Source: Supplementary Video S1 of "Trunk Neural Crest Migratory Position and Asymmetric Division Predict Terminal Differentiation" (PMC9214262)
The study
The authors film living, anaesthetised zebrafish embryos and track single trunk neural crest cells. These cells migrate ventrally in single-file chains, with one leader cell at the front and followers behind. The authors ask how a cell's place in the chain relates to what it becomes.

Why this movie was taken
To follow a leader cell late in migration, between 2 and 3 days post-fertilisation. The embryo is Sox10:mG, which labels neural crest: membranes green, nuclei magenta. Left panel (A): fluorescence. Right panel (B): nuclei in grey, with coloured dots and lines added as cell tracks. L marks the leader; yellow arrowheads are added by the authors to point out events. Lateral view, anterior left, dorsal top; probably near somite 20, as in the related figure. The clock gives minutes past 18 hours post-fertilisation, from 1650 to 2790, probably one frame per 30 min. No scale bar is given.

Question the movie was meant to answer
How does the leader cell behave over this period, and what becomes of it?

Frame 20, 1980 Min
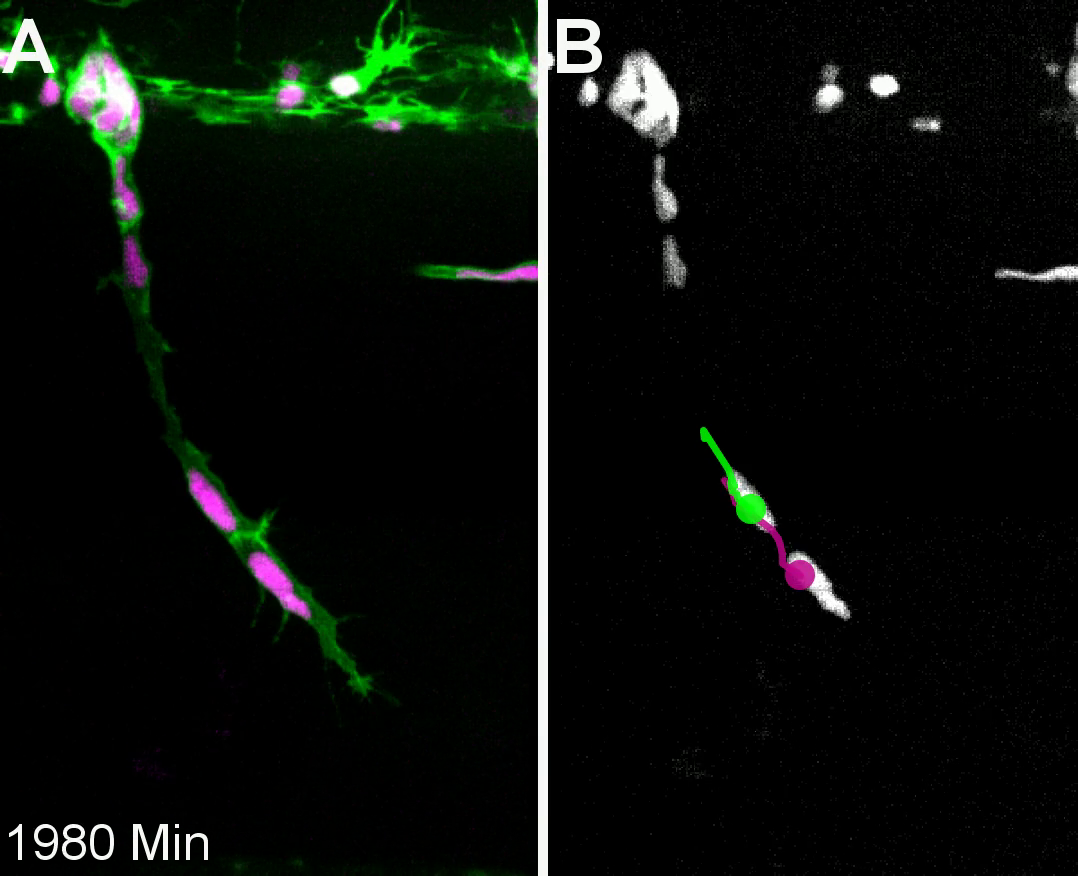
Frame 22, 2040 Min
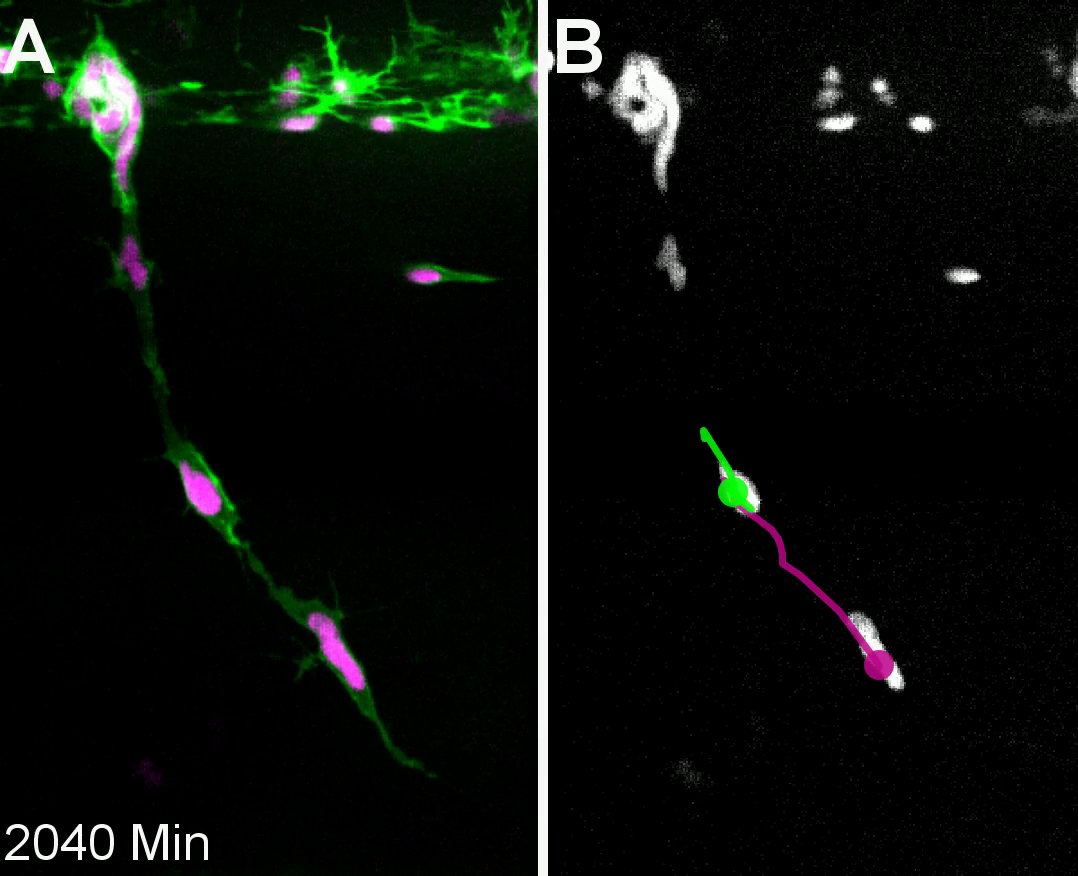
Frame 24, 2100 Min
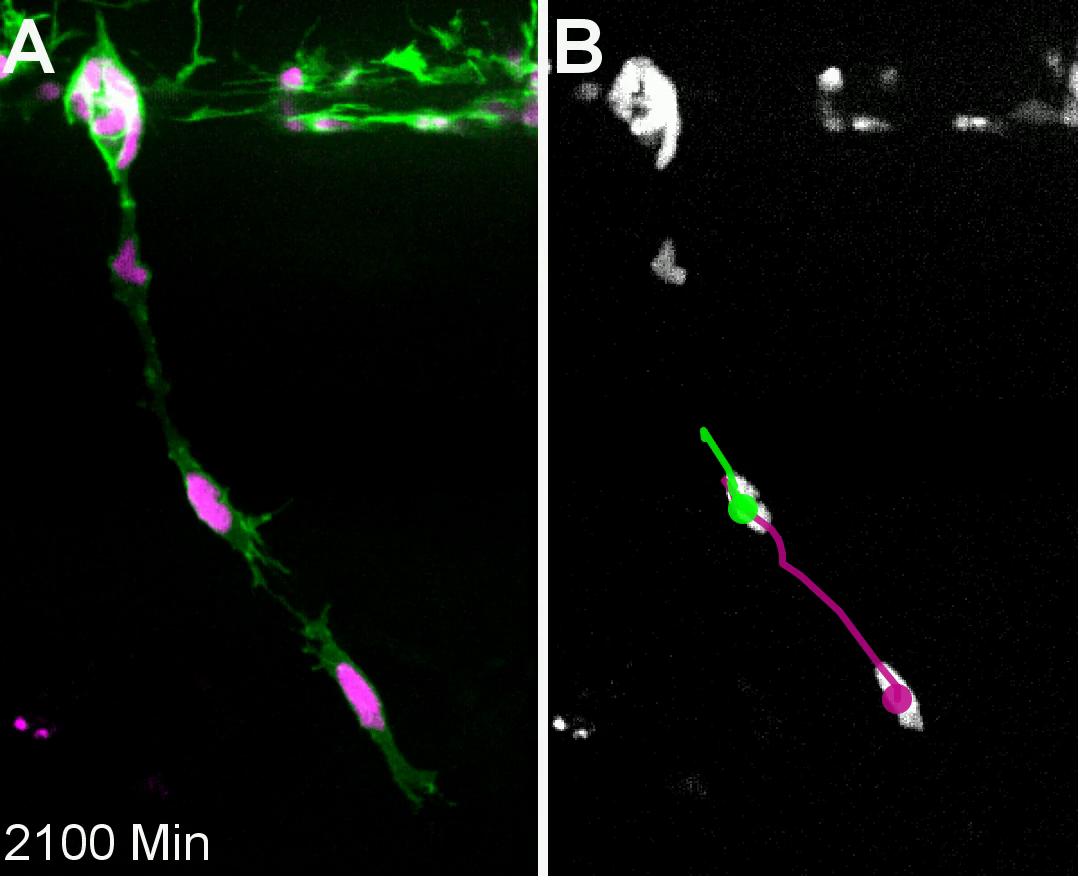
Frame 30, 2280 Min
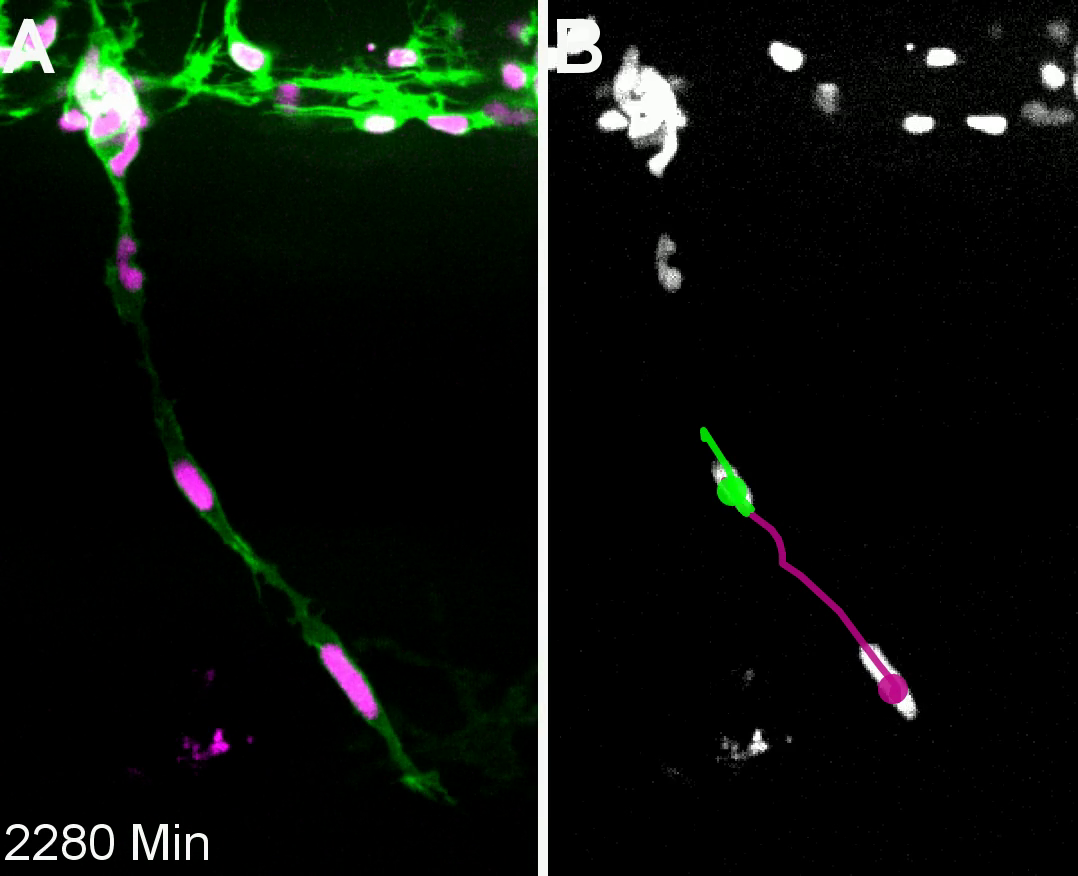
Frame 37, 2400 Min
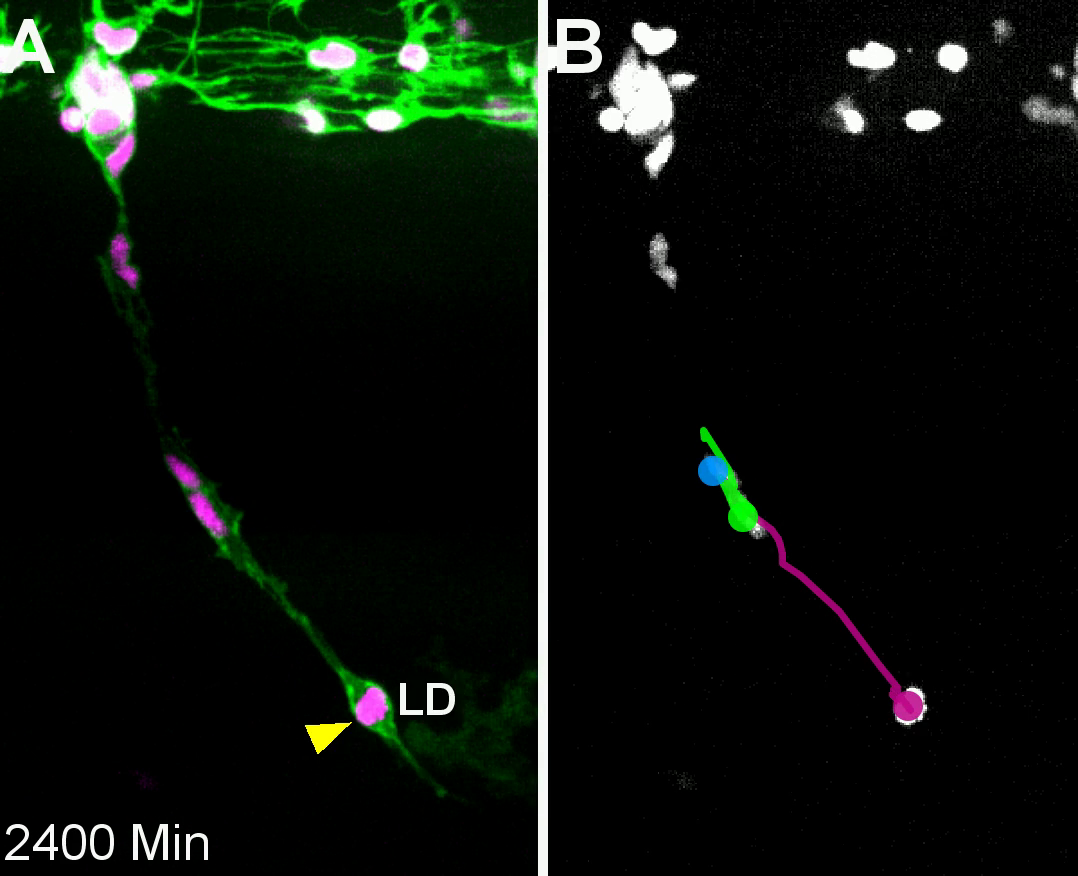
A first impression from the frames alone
After each later division the dorsal sister moves back up the path. Seen: the follower's upper daughter is drawn into the probable DRG from about 1950 to 2100 min. LP's dorsal daughter travels dorsally by more than one nuclear length by 2670 min. LD's dorsal daughter retreats toward LP's daughters between 2460 and 2580 min. After the first leader division, LP also slips slightly dorsally. The notes treat these as separate events, but together they look like a repeated pattern in which a division in the file is followed by dorsal movement of the rear sister. For the follower and LP the main movement starts about 4 h after division; for LD it is sooner. Inference: delayed contact repulsion between sisters, recoil along a tensed cord, or a dorsal attraction could spread cells along the nerve path.

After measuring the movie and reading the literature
Rear daughter cells sometimes drift back after dividing
In zebrafish neural crest chains, the rear daughter made a lasting move back toward the spinal cord, starting about 4 to 5 hours later, after 2 of 6 divisions that could be scored, so it is not a rule, and the paper already reports that the leader's rear daughters retract on average.

The tests that would settle cause (ablating a sister, cutting the cord, many chains) cannot be run here, and the repeat test came out against a rule: Video 3 shows no sustained return in 2 scorable divisions.

Trunk neural crest cells go down the embryo in single file. The first reader proposed that after each later division the dorsal sister moves back up the path. I measured nuclei in the panel without overlays, with freeze-repeats removed.

A sustained return follows 2 of 4 divisions in the main chain. The follower divides at 1650 min; its upper daughter waits about 5 h and then moves 7-10 um into the DRG mass, while its sister stays. LP divides at 2310 min; its upper daughter lies against its sister for about 4 h, travels 16 um dorsally and anteriorly, about 10 um of it relative to the sister, and stops. Control nuclei in the same chain never shift dorsally by more than 3.4 um in 180 min, and landmarks do not explain the moves. Part of LP's daughter's path may be in depth, because its signal drops as it leaves.

LD's upper daughter is intermediate. It rises 8.3 um from birth, more than controls, but comes back to within 3 um; the gap is made mostly by its advancing sister. The first leader division is negative: LP slips slightly and then goes ventrally. In Video 3 the leader's rear daughter goes back and then onward, and F1's upper daughter has no net return. Video 4 is too short, and Video 2 is fixed.

I tested a spacing explanation and it did not hold. LP's daughter went to the larger gap but the follower's to the smaller, and the drop in spacing variation to 0.23 is matched by a symmetric separation at 0.27. Sister repulsion and cord tension remain untested; late, slow movement argues against simple recoil.

The best account is ordinary: followers at the DRG edge contribute a cell to it, and proximal leader-lineage cells are poorly directed. The source says that proximal leader daughters retract dorsally after division, and Fig. 1B draws the LP daughter's return without comment, beside text saying cells retain their positions. All four figures were viewed. Chain cells are already known to turn back after ablation. What is left is the late timing in two cells of one chain. I found no paper on it, but searches covered only open titles and abstracts.

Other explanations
(1) Gap-filling or even spacing, about 10%. FOR: LP's upper daughter moves toward the larger gap (220 px above, 119 px below). AGAINST, now tested: the follower's daughter moves toward the smaller gap (60 above, 231 below), so the rule holds in 1 of 2; and the fall in spacing variation (0.58 to 0.23) is not special, because the same separation made symmetrically gives 0.27, with only the ventral sister moving 0.36, and only the dorsal sister moving 0.22.
(2) Delayed repulsion between sisters, about 10%. FOR: LP's daughters touch for hours and then part. AGAINST: in neither sustained case does the ventral sister move away; no contact collapse is resolved at 30 min. Untested.
(3) Cord tension, about 10%. FOR: coherent small dorsal shifts of undivided LP and LD at 2100-2280 min, and of F1 with LP in Video 3 at 740-800 min. AGAINST: sustained moves start 4-5 h late and take 1.5-3 h, unlike simple recoil. Untested by cutting.
(4) Dorsal attraction, about 5%. Ventral sisters in the same chain do not respond.
(5) Drift or tracking error, about 5%. Excluded as the main cause for the two sustained cases by sisters and landmarks. A depth change in LP's daughter remains possible.

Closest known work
Nearest: PMC9214262 (source, opened). Same chain; reports dorsal retraction of the leader's proximal daughters and draws the LP daughter's track. Left as new: only the late onset and slow travel of two rear daughters in one chain, both second-look details.
PMC4893160 (passages opened): cells stall before division; a leader isolated by ablation repolarises backward; neighbours invade an ablated space. Same: chain cells can turn back. Differs: ablation during migration.
PMC9129880 (passages opened): division patterns of leaders and followers; the retraction terms searched gave no match.
Not opened, abstracts only: PMC4181976 (contact-mediated retraction of glia), PMC11052573 (contact inhibition of locomotion in Schwann cells), PMC4586040 (dorsal migration of sympathetic ganglia).

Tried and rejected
Gap rule: fits 1 of 2 sustained events. Spacing gain as evidence: rejected, symmetric separation gives 0.27 against 0.23 observed. Whole-stack drift: rejected for the two sustained moves. Band edge as landmark: unusable, the detector jumps. Fixed-threshold segmentation merges LP's daughters, so a two-component fit was used; positions at 2400-2550 min are less certain. Immediate elastic recoil: rejected by timing for the two sustained cases. Video 3 colour-dot tracks are coarse where dots overlap.

